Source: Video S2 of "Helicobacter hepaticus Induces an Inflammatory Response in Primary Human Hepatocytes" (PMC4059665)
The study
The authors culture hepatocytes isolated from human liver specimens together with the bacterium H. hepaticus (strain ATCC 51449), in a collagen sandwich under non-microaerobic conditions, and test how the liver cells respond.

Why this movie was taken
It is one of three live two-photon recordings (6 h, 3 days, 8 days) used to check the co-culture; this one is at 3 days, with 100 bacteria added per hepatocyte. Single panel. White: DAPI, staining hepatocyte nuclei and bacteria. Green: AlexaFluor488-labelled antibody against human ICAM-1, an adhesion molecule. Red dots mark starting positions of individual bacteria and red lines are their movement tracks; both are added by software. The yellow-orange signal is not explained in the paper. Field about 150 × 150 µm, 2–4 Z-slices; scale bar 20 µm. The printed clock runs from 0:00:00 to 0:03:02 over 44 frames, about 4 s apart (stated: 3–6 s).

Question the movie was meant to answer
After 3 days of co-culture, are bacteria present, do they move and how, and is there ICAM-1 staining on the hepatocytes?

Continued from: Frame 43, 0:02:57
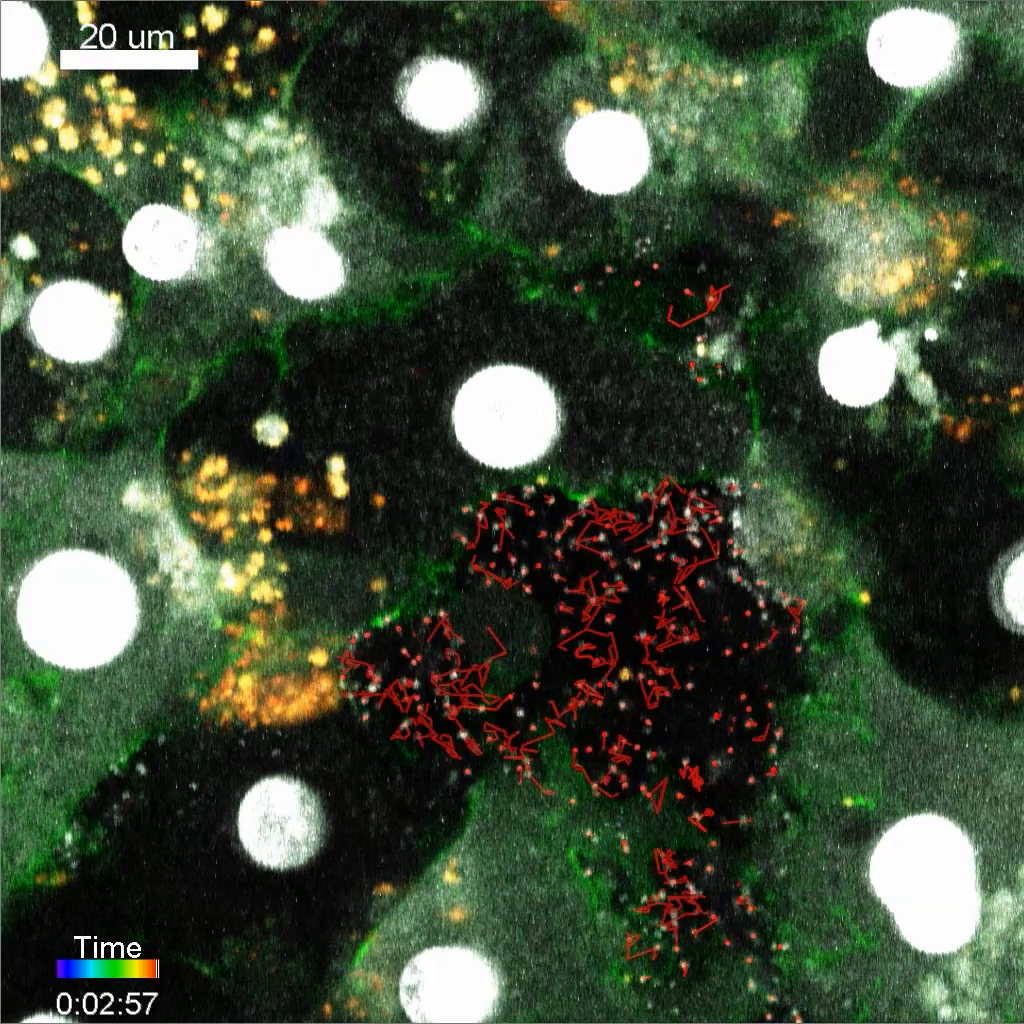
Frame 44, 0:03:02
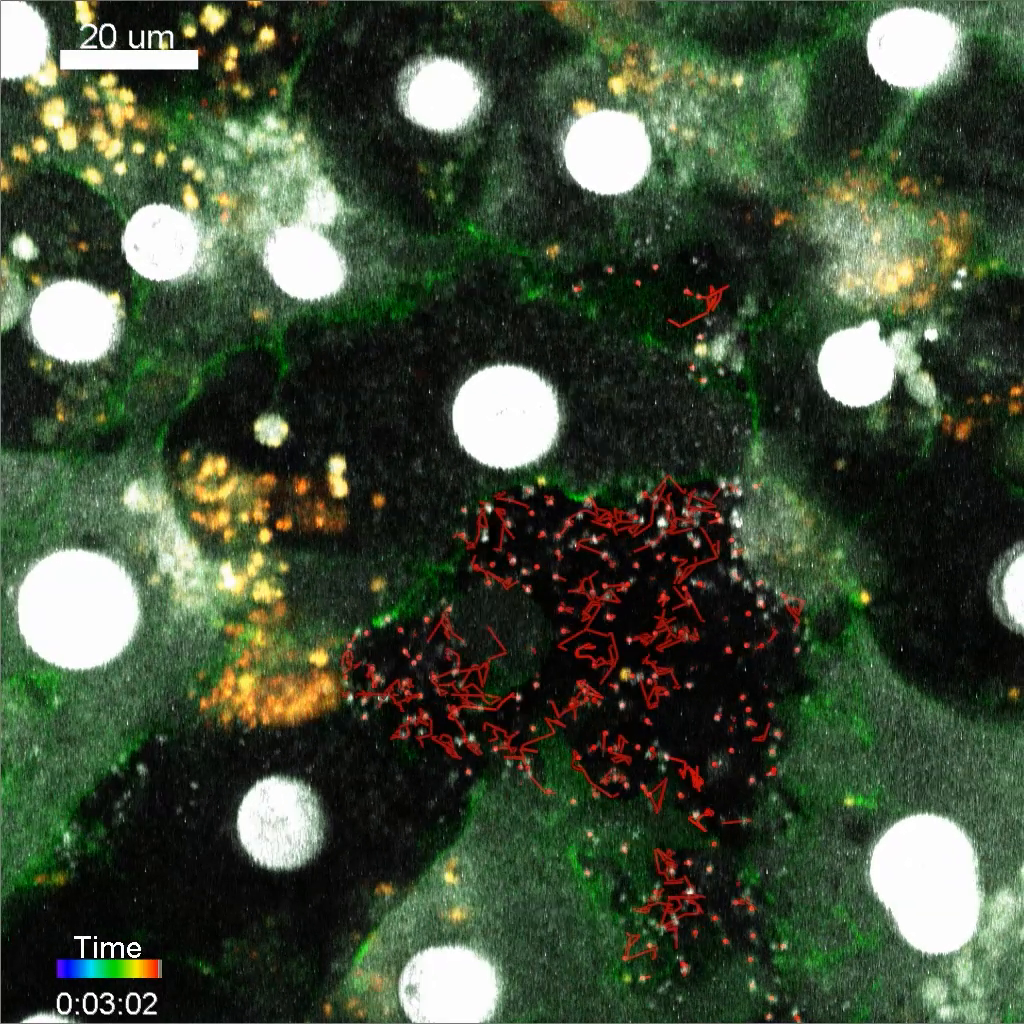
The bacteria change little over this last 5 s: most tracks gain only small local steps, and no common drift or clearing of the gap develops. The star-shaped track near the gap's lower edge, which had stayed folded within about 4 µm, now reaches out by a step of roughly 3 µm. A bacterium breaking loose could do this, and free diffusion would carry it that far, although the software could equally have jumped to a close neighbour. Tethering is therefore less certain.

The path over the rounded body gains nothing, consistent with loss of that bacterium.

The movie closes with abundant bacteria, many stationary and the rest locally mobile, beside hepatocytes whose nuclei and borders have stayed in place for three minutes. Well over half of the bright bacteria in the large gap at the start still have one at the same spot. ICAM-1 staining keeps its pattern but has dimmed by about a quarter, probably from photobleaching. Neither flagellar swimming, bacterial entry nor ICAM-1 induction is established.

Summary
After three days together without microaerobic gas, abundant DAPI-positive bacteria share the culture with human hepatocytes. From 0:00:00 they crowd the cell-free spaces, which the hepatocytes' ICAM-1-stained membranes border. By 0:00:25 they divide into two groups. About two-thirds of the bright ones in the large gap hold their spot for a minute or more, most consistently along hepatocyte margins but also in the open gap, so they are probably held by membrane, collagen or the culture surface. The rest move in unrelated directions while nuclei hold still, so neither flow nor stage drift explains it; the small pocket beside the dark lower hepatocyte is the liveliest. Links between frames reach at most about 5 µm in 4 s, which free diffusion could occasionally give. The straight 13 µm path at 0:02:07 was joined from pieces drawn out of order and is not a run. Tracks show only about the last minute, so their density does not measure changing activity. Tracks nearly join between the pockets by 0:02:32, suggesting that these connect. The hepatocytes keep their shape and ICAM-1 pattern, while the border label dims steadily by about a quarter, probably from photobleaching.

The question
The movie answers partly. Bacteria are clearly present at 0:00:00, although size and DAPI alone cannot identify the species. Some move from 0:00:25 to 0:03:02, in short, reversing, uncoordinated steps, while many are stationary. Flagellar swimming is possible but not shown: crowding, 4 s sampling and a thin section make links uncertain and miss fast swimmers. In the study's other recordings, a similar share holds still at 6 h, but about nineteen in twenty do at 8 days, so bacteria in this 3-day field are still mobile in a way the 8-day ones are not. These are single fields. ICAM-1 antibody labels hepatocyte borders and gap-lining membranes in every frame. This shows staining, but not that bacteria induced it, which needs uninfected controls. Nor does the movie establish entry into hepatocytes.

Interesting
1. Most bright bacteria stay in place while neighbours wander, at gap margins and in the open gap alike. This could mean adhesion to hepatocyte membrane, collagen or the culture surface. I am confident that they are immobile, but not of the cause. Faster three-dimensional imaging, membrane and collagen labels, and non-flagellated mutants or killed bacteria would separate adhesion, trapping and diffusion.

2. A few bacterium-sized DAPI-positive specks lie over the dark lower hepatocyte, keeping their places, and their number does not rise during the movie. They may be bacteria on or in the cell, or granules or debris. Confidence in any reading is low. Z-stacks with a bacterial label, plus inside/outside staining or gentamicin protection, would test this.

3. Some hepatocytes have diffuse interior signal while neighbours stay dark. Border ICAM-1 label fades by about a quarter, but the diffuse signal in at least one cell hardly fades and in others fades partly. Much of it may therefore be autofluorescence or DAPI background rather than antibody that entered leaky cells; replenishment of a freely diffusing label is an alternative. The difference is clear, its cause uncertain. An unstained culture, an isotype control and an impermeant viability dye would help, and uninfected cultures would show whether bacteria matter.

